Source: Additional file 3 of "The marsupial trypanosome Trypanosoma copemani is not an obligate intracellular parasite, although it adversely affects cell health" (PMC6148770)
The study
The authors incubate cultured mammalian cells with T. copemani (genotypes 1 and 2) or T. cruzi, and use light, live-cell confocal and electron microscopy to examine attachment, possible cell invasion and the state of the host cell membrane.

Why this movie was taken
It is a control without parasites. PtK2 cells (potoroo, a marsupial, kidney epithelial line) grow on a glass-bottom dish in full MEM medium with 10% fetal calf serum and propidium iodide (PI). Grey is the transmitted-light (DIC) image; red is PI, which does not cross intact membranes and fluoresces when bound to DNA, so it marks cells with compromised membranes. Single panel, live confocal time-lapse, covering 8 to 24 h of incubation in 57 frames; the paper gives intervals of 15-60 min, but the exact interval here is not stated. No clock or scale bar is visible in the two frames checked. The first and last frames do not obviously show the same cells; whether the field moves or changes is unsure.

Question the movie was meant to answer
Without parasites, what happens to PI staining and to the appearance and behaviour of the cells over this period?

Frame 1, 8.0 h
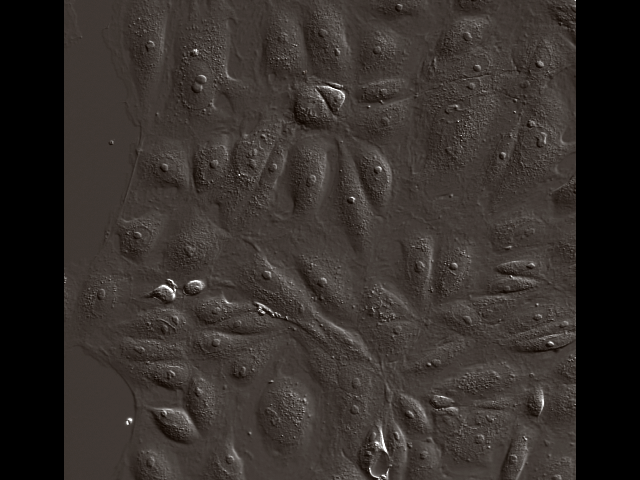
PtK2 cells form a kidney epithelial sheet: they spread thinly on the glass, hold on to it through adhesions and to one another through junctions, and advance into open space with flat actin-driven lamellae. An intact plasma membrane keeps propidium iodide out, so PI reaches DNA and fluoresces only when a cell loses that barrier. With no parasites present, this dish tests how much membrane failure, death, division and movement the culture shows on its own, giving the baseline against which any trypanosome effect must be judged.

At 8 h the sheet looks healthy and its barrier holds, with no PI-bright nucleus visible. Most cells are well spread, with smooth nuclei carrying one or two prominent nucleoli and granular cytoplasm, probably mitochondria and vesicles, packed around them. On one side the sheet ends in a thin margin facing bare glass, room into which it could expand.

A few cells differ. Of two thick, closely apposed cells in the upper sheet, the larger is coarsely granular and shows no clear nucleolus, so it may already be in mitosis; the smaller could be a recent daughter or a poorly spread neighbour. Small refractile bodies, and a cell around a large cavity, may be stressed or dying. Their lack of PI suggests intact membranes, or remnants without accessible DNA; one frame cannot separate these.

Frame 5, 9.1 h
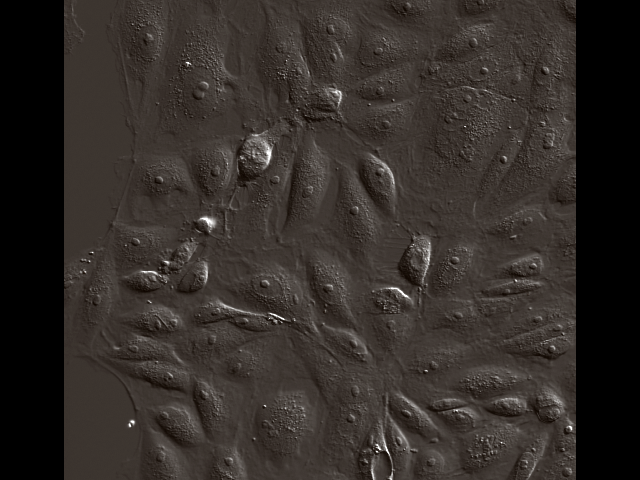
Several cells let go of their spread footprint within the hour, most likely to divide, while the rest of the sheet stays put. The larger of the two apposed upper cells goes first: it draws onto retraction fibres by 8.3 h, becomes blebbing lobes by 8.6 h and lies as two lowering masses parted by a groove at 9.1 h, fitting cytokinesis. Above the small refractile bodies, a flat cell's nucleolus becomes indistinct, the cell thickens, and by 8.9 h it has split into blebbing masses around a gap of bare glass. Nearby, another cell loses its nucleoli and by 9.1 h has rounded, still tethered by retraction fibres; two cells across the sheet contract similarly.

Mitotic entry would explain this: the nucleus is dismantled, adhesions weaken and cortical actomyosin tightens. Apoptotic contraction and blebbing remain possible, as PtK2 cells often stay fairly flat through mitosis. PI cannot decide, since no nucleus takes it up and early apoptotic cells also exclude it.

The small refractile pair, earlier suspected of stress or death, enlarges into flatter oval cells, so they were probably young daughters respreading.

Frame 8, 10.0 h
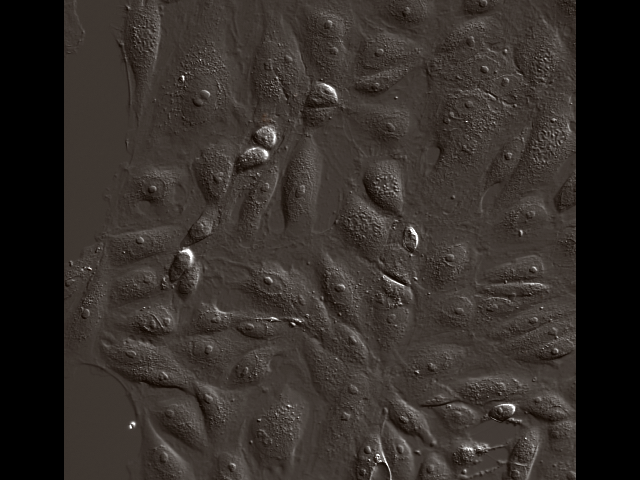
Division, rather than death, now best explains the rounding. The tethered cell splits into two violently blebbing halves by 9.4 h, and by 10.0 h these have become two smooth, compact cells. A contracted cell across the sheet divides on the same schedule; one half appears to flatten back among its neighbours, while a small refractile cell remains beside it. The earlier blebbing masses have likewise calmed into smooth ovals, which weakens the apoptosis reading. The blebs probably form where cortical actomyosin tension pushes membrane off the cortex during cytokinesis, then subside as the cortex relaxes.

Near the lower edge, a granular cell retracts and separates into blebbing masses by 9.7 h, leaving beaded retraction fibres over a gap; respreading has only begun.

Two adjacent mid-sheet cells lose their nucleoli and turn coarsely granular by 10.0 h, probably entering mitosis. No nucleus takes up PI. A faint PI-stained patch does appear at 10.0 h, but it lies beside the upper compact daughter rather than over a nucleus, so debris carrying DNA is likelier than a leak in that cell.

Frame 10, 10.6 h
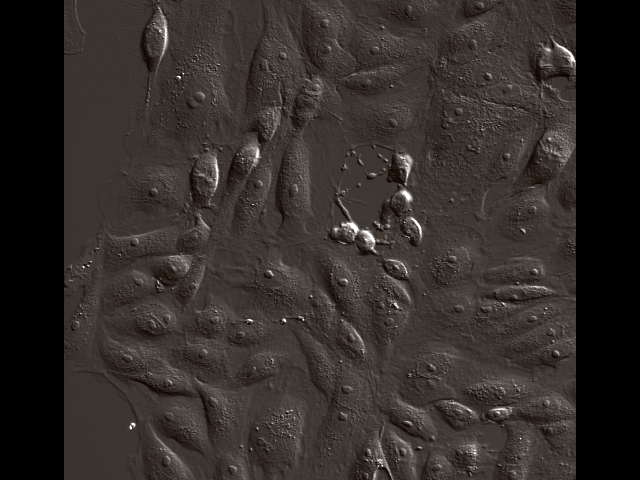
The two mid-sheet cells suspected of entering mitosis confirm it by dividing. By 10.3 h both have pulled in to compact bodies anchored by retraction fibres, and the upper one carries a narrow band across its middle, probably aligned chromosomes. By 10.6 h each has become two rounded halves. Beaded fibres still span the bare glass they vacated; these probably keep old adhesion sites that can guide respreading, as in other cultured cells (PMC7614879).

More cells follow. A flat cell near the older daughters loses its nucleolus by 10.3 h, then contracts by 10.6 h with a similar transverse band, suggesting metaphase. A cell at the free margin and two coarsely granular cells on the opposite side also contract, probably in mitosis, though their outcome is not yet visible.

Earlier daughters lengthen and flatten. A small refractile cell near the lower gap shows a nucleolus, but it narrowed from a spindle that was never seen to divide, so weak adhesion fits better than recent mitosis.

The PI patch has gone by 10.3 h. A second, smaller one lies just outside a contracting mid-sheet cell at 10.3 h and is gone by 10.6 h, so both were probably drifting debris. No nucleus is PI-bright: dramatic rounding, blebbing and gaps arise without detectable membrane failure.

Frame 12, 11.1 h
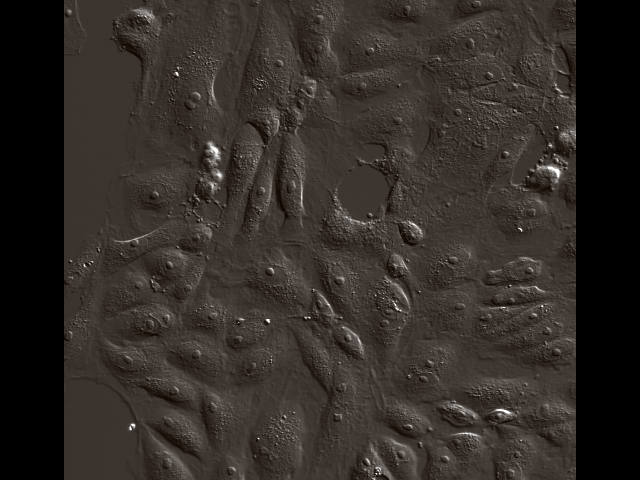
The sheet is now mostly rebuilding itself after division, with flattening nearly as fast as rounding was. By 10.9 h the compact mid-sheet daughters have lengthened along the rim of the gap, and by 11.1 h they lie thin and granular against their neighbours, leaving a smaller, smooth-edged hole. New adhesions and actin-driven lamellae, probably guided by the retraction fibres, would explain this return. Their nucleoli are not yet distinct, so cell shape seems to recover before nuclear reassembly is complete.

Other suspected divisions gain support. The contracted cell beside the older daughters becomes two rounded halves by 10.9 h, which bleb by 11.1 h. The free-margin cell resolves into a round body and a flattening arm, then a broad lamella spreads onto open glass. Across the sheet, one suspected cell gives flattened progeny; another contracts into blebbing masses beside a new gap, its outcome less certain.

No PI-bright nucleus appears, so these events still resemble cell-cycle remodelling rather than membrane failure.

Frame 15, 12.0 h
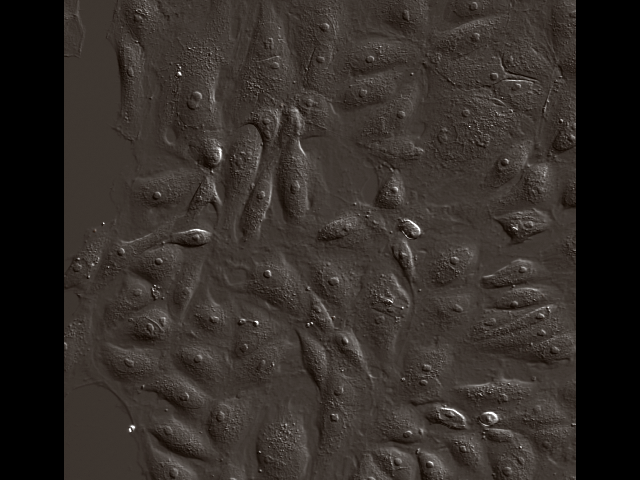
The sheet is closing the holes that division opened, as daughters respread and rebuild their nuclei. The mid-sheet gap shrinks steadily and by 12.0 h is almost filled by thin lamellae. One bordering daughter now shows a clear nucleolus, roughly 1.4 h after the split, which supports nuclear recovery lagging behind spreading.

The uncertain blebbing pair across the sheet now looks like daughters: they become smoother by 11.4 h, their gap closes, and they flatten by 12.0 h. At the free margin, two flat cells with nucleoli replace the round body and arm. Sisters do not always keep pace: below the older double-nucleolus cell, one stays rounded while the other extends processes.

Not every contraction is mitotic. A cell below the recovered pair pulls in to an angular shape yet keeps a nucleolus, perhaps through actomyosin retraction or early prophase. Several small cells grow more compact and refractile, possibly from poor adhesion or stress. None becomes PI-bright, so membrane failure is still not detected.

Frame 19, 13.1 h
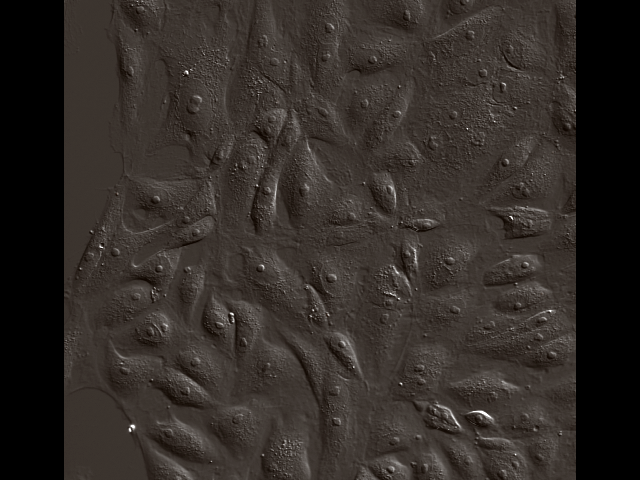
The sheet is in a respreading phase, with no clear new division this hour, and several cells I suspected of stress turn out to adhere well. The bright cell beside the mid-sheet daughters lowers into a thin spindle with a nucleolus by 12.6 h, and the small one near the free margin flattens too. Below the double-nucleolus cell, the lagging sister loses its rounded profile by 12.6 h and then lengthens, so its spreading was delayed rather than failing.

Mid-sheet, an elongated cell fans a broad lamella sideways from 12.6 h, probably through Rac-driven actin assembly, while the neighbouring daughter flattens almost out of relief.

Two cells in the lower sheet instead thicken and part along a sharp cleft by 12.9 h. Both keep nucleoli, so local contraction or junction loosening fits better than mitosis. The angular cell widens without dividing, weakening the prophase idea. The lower refractile pair remains compact, one member coarsely vesicular and possibly stressed, but no PI-bright nucleus appears.

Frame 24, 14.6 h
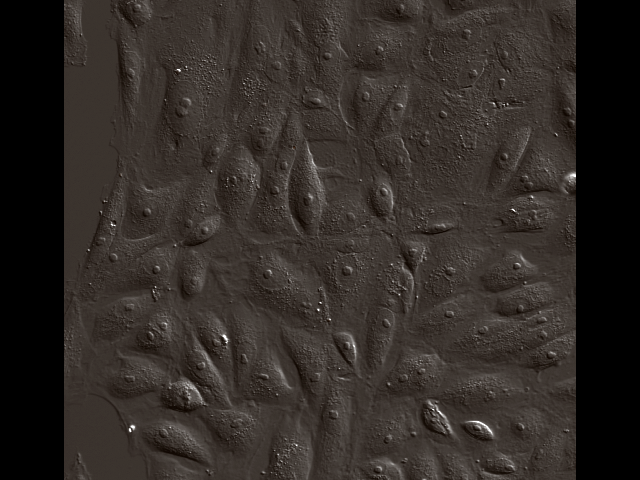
Mitotic rounding has probably resumed while other cells keep closing gaps. In the lower sheet near the free margin, an elongated cell with a clear nucleolus thickens by 13.7 h, then loses it and is a compact, granular mound by 14.6 h. A second rounded cell at the field's edge may be doing the same, and a thickening mid-sheet cell with clustered granules may be preparing, but none has visibly divided.

The mid-sheet cell with the broad lamella behaves differently: its margin becomes spiky by 14.0 h and withdraws, leaving a spindle body beside thin trailing strands. It keeps its nucleolus, so actomyosin retraction fits better than mitosis for now.

Slits among the free-margin cells fill with thin lamellae, and a cell enters the bare glass from outside the field. The lower vesicular cell shrinks, consistent with stress or early death, but still shows no PI-bright nucleus, so membrane failure remains undetected.

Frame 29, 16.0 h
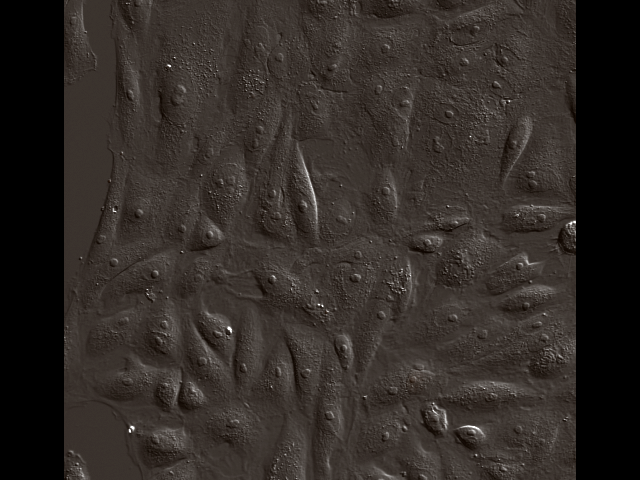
Mitosis continues in this uninfected sheet, but one flat cell also admits PI, the first nuclear uptake seen here. Next to the vesicular cell two nuclei lie close together. Neither stains at 15.7 h; at 16.0 h one carries a faint, nucleus-shaped PI signal, strongest over its nucleolus, while its partner stays dark. A small leak in one of two overlapping cells fits, since a shared cytoplasm should stain both. The cell stays flat and nucleolated, so this leak comes without rounding or blebbing; its cause is not visible.

The compact mound near the free margin divides: it blebs around a gap by 14.9 h, and two smoother daughters sit side by side by 16.0 h with nucleoli returning. A cell at the upper edge of the field blebs at 15.4 h and is flattening at 15.7 h, so it too probably divided. Opposite the margin, two flat cells lose their nucleoli and turn coarsely granular by 16.0 h, probably entering mitosis. The mid-sheet cell with clustered granules instead flattens with nucleoli intact.

Beside the oval mid-sheet cell, a thin-rimmed hole widens by 14.9 h where a smaller one had closed after 13.1 h. Tension probably parts a thin lamella there, since both bordering cells keep nucleoli; strands cross it by 16.0 h. The vesicular cell stays shrunken and PI-negative.

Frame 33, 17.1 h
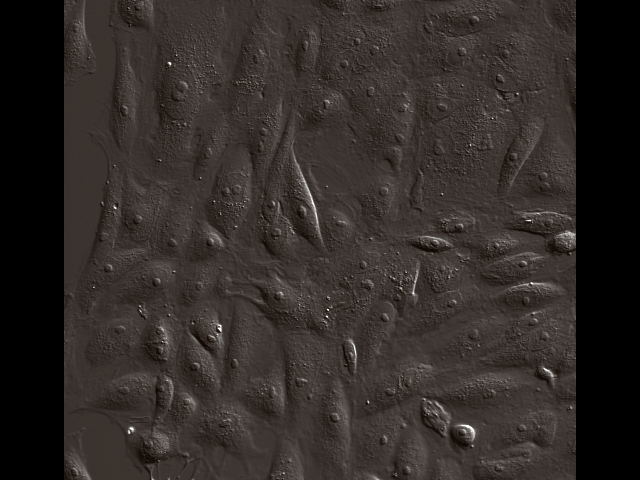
The nucleus that admitted PI loses about half its signal between 16.0 and 17.1 h while its cell stays flat and keeps a nucleolus. A brief membrane leak that resealed would fit, the dye then washing out or bleaching. Mechanical stress commonly wounds cell membranes, and wounded cells can reseal within 30 seconds (PMC4814109), faster than these frames could show.

The sheet completes another set of divisions and repairs the first resulting hole within about an hour. Of the two suspected mitotic cells opposite the free margin, the upper stays fairly flat, begins to part at 16.3 h and forms blebbing masses around bare glass at 16.6 h. Its granular daughters have almost closed the gap by 17.1 h, so their lamellae apparently spread soon after cytokinesis.

The lower cell shows a transverse band at 16.3 h, consistent with metaphase, and at 16.6 h parts into a bright blebbing body and a granular mass at the field's edge, probably sisters. The inner one is left small and crumpled by 17.1 h. The rounded cell at the field's edge blebs, becomes two-lobed and then lowers, so it probably divided.

Near the free margin, a cell contracts and blebs by 16.6 h, then stays compact above retraction fibres, its division unproven. The lower refractile cell rounds while keeping its nucleolus, suggesting weakened adhesion rather than mitosis.

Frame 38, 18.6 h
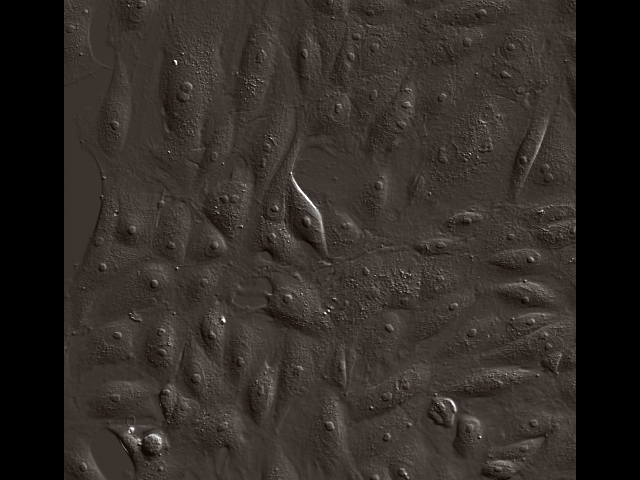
The contracted cell near the free margin now divides, settling what I left unproven. It rounds into a smooth oval by 17.7 h, holds that shape at 18.0 h, and becomes two blebbing bodies by 18.3 h. By 18.6 h one daughter remains round while the other spreads an arm along bare glass, so the sisters regain adhesion at different rates.

Other rounded cells respread. The lower refractile cell with the persistent nucleolus flattens from 17.4 h, so its rounding was reversible, probably an adhesion change rather than mitosis or death. The crumpled body opposite the free margin also lowers and spreads into an angular shape, as a slow daughter would.

Upstream along the free edge, the incoming cell's lamella reaches the margin cell, narrowing the bare strip. The vesicular cell instead rounds up by 18.0 h and stays crumpled inside, remaining the likeliest stressed or dying cell, yet it excludes PI.

The nucleus that took up PI at 16.0 h fades to about the level of its surroundings by 18.3 h. It keeps its outline and nucleolus in a flat cell, which favours resealing and survival over death.

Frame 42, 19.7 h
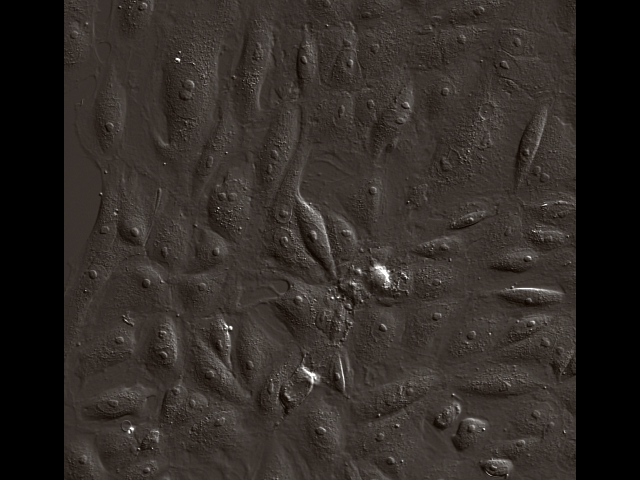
Two neighbouring mid-sheet cells probably enter and complete mitosis within about an hour. The large granular cell beside the oval cell already lacks a clear nucleolus at 18.6 h. It draws inward by 19.1 h, forms a thick mound at 19.4 h and becomes blebbing masses at 19.7 h. A flat cell below it turns coarsely granular, then rounds at 19.4 h around an irregular central structure, possibly condensed chromosomes, and by 19.7 h is parting into lobes. Cytokinesis fits the earlier sequences, but apoptotic blebbing remains possible until smooth daughters appear. A granular, nucleus-like body at the oval cell's flank is already visible at 19.4 h, before the upper mound parts, so it probably belongs to an overlapping neighbour rather than to a daughter.

The free-margin daughters flatten and close their gap within about an hour, while lamellae cover the bare strip farther up. The vesicular cell lowers and lengthens, weakening my suspicion that it is dying.

No further nucleus takes up PI, and the one stained at 16.0 h still has a nucleolus in a flat cell. The bright patches are refractile, thick cell bodies, not dye.

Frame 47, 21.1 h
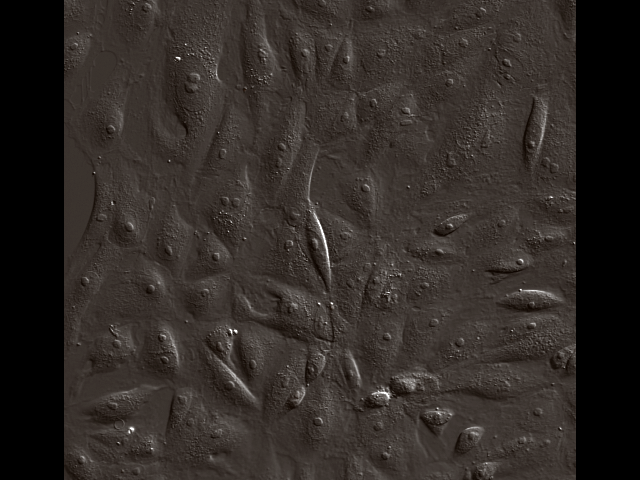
Both mid-sheet mitoses now appear to end in viable daughters, so the apoptotic reading I left open weakens further. The lower cell separates into two compact bodies by 20.0 h, and these become ovals by 20.6 h and narrow, flattening spindles by 21.1 h. The upper cell's blebs subside from 20.0 h and it lowers into thin granular cytoplasm, though I cannot trace both daughters. The nucleus-like body at the oval cell's flank flattens across a closing slit; as it was there before cleavage, it is more likely a neighbour's nucleus.

Another division follows quickly, beside the nucleus that took up PI at 16.0 h. Its unstained partner loses its nucleolus by 20.0 h, and the elongated cell around it pulls in by 20.6 h, forms a long, thick mound at 20.9 h and is two blebbing bodies at 21.1 h, fitting cytokinesis. The once-stained nucleus still has a nucleolus at 20.3 h, more than four hours after uptake. This asynchrony supports two overlapping cells; afterwards the mound hides the survivor.

In the lower refractile group, the cell next to the rounded one takes an angular shape, suggesting renewed adhesion. No further nucleus takes up PI through repeated rounding and blebbing.

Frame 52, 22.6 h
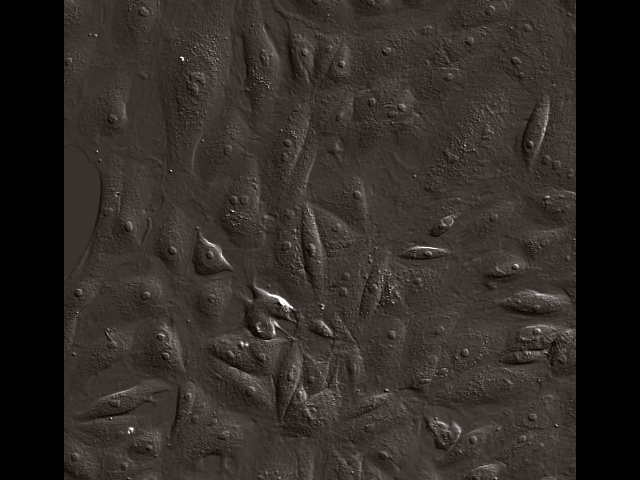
Division continues, and cells that have just divided recover quickly. The two blebbing bodies left from the last division smooth by 21.4 h and lie as thin spindles by 21.7 h, supporting cytokinesis. Opposite the free margin, a granular cell without a nucleolus carries a transverse band at 21.4 h, separates two dense masses at 21.7 h and blebs at 22.0 h, matching metaphase, anaphase and cytokinesis. By 22.6 h one daughter is a slim spindle lying along a neighbour that kept its nucleolus throughout; the other curves against the field's edge.

Mid-sheet, the large cell bordering a temporary hole loses its clear nucleolus, mounds up by 22.0 h and becomes lobed and blebbing by 22.6 h, with strands still anchoring it. Mitosis is likely, but apoptosis stays open until smooth daughters appear. Its withdrawal leaves the nucleus-like body at its flank as a separate small cell. Below, another flat cell draws into a granular mound, possibly entering mitosis, and the double-nucleolus cell's nucleoli become indistinct, perhaps early prophase.

An angular neighbour thickens but keeps its nucleolus, suggesting actomyosin retraction instead. No nucleus takes up PI in this interval.

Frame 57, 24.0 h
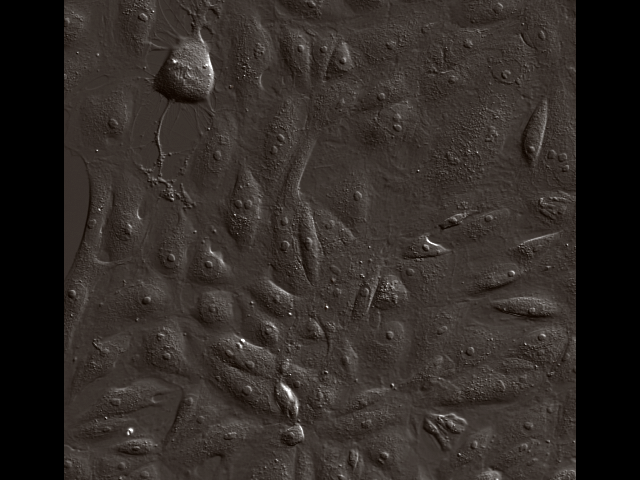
The sheet ends the 24 h still cycling, with divisions finishing and a very large cell probably entering mitosis. That cell, beside the free margin with indistinct nucleoli at 22.6 h, is still flat at 23.1 h but now filled with coarse threads where its nucleus was, probably condensing chromosomes. It pulls in at 23.4 h and is a flask-shaped body by 24.0 h. Branching remnants and retraction fibres stay stuck to the bare glass, so its cortex contracts faster than its adhesions release. An irregular central band may be condensed chromosomes, but division is not seen.

The lobed mid-sheet cell does divide: its blebbing halves smooth by 23.1 h and show nucleoli by 24.0 h, making apoptosis unlikely. The granular mound below splits by 23.1 h; one probable daughter flattens while the other stays compact. Its spindle neighbour then rounds and constricts, perhaps dividing too. The angular cell respreads undivided, supporting reversible contraction.

No nucleus takes up PI in this last interval. Over 24 h the rounding, blebbing and gaps arise without PI uptake, and the only stained nucleus, faint and transient at 16.0 h, was in a flat cell.

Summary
PtK2 cells form a thin epithelial sheet held by adhesions and junctions. They divide by giving up much of their spread area, then respread and close the holes left behind. At 8.0 h the sheet is mostly flat, with nucleolated nuclei and a free margin on bare glass. From 8.3 to 12 h many cells lose their nucleoli, contract on retraction fibres and split into blebbing halves. The halves smooth and flatten, often within about an hour, and clear nucleoli tend to return later. Around 13 h respreading dominates, then divisions recur from about 14.6 h to the end. Other cells contract or open gaps while keeping their nucleoli, which suggests reversible actomyosin tension or loosened adhesion. At 16.0 h one flat cell's nucleus takes up a little PI, which fades over about two hours while the nucleolus persists. Meanwhile lamellae and incoming cells cover much of the bare glass by 24.0 h, when a very large cell has rounded, probably for mitosis. Actomyosin, adhesion and Rac roles are inferred, since none was labelled.

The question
Without parasites, the sheet stays attached, motile and dividing, and nuclear PI uptake is rare, faint and transient. One nucleus stains between 15.7 and 16.0 h, falls to half by 17.1 h and is near background by about 18.3 h; brief patches at 10.0 and 10.3 h and scattered granule-sized specks lie outside nuclei and are probably debris. The companion parasite dish shows signals roughly twenty times stronger in many places from its first frame, though matching display settings cannot be assumed. Rounding, blebbing, retraction fibres and gaps occur without PI uptake (11.1, 19.7 and 24.0 h), and most cells that could be followed respread (14.6 h shows the recovered sheet). The movie answers the question clearly for appearance and behaviour, and for PI with limits: faint staining is easily overlooked, early apoptosis excludes PI, and detached dead cells could be missed. Rounding or blebbing alone should not be scored as parasite damage, nor a single weak nucleus as parasite-induced death.

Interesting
First, the transient PI uptake looks like a membrane leak that resealed. The nucleus beside it stayed dark, and the stained one still had a nucleolus at 20.3 h. Mechanical tension in the crowded sheet could have torn the membrane. I am fairly sure of the uptake and fading, less sure of repair, because dye loss and bleaching look alike. Faster imaging with a calcium reporter, a second impermeant dye added later and a final detergent step would test it.

Second, the very large cell near the margin keeps two touching nucleoli from 8.0 h to about 22 h, then rounds late. It could be polyploid after an earlier failed division, with a long cycle. Confidence is low, because nucleolar number does not give ploidy. DNA-content imaging, chromosome counts and longer tracking would test it.

Third, some sisters respread at different rates, as at 12.0–13.1 and 18.6 h. Unequal inheritance of adhesions, or different access to bare glass and neighbours, could cause this. I am fairly sure of the delay but unsure of its cause. Labelled paxillin and actin on micropatterned substrates would help separate these.

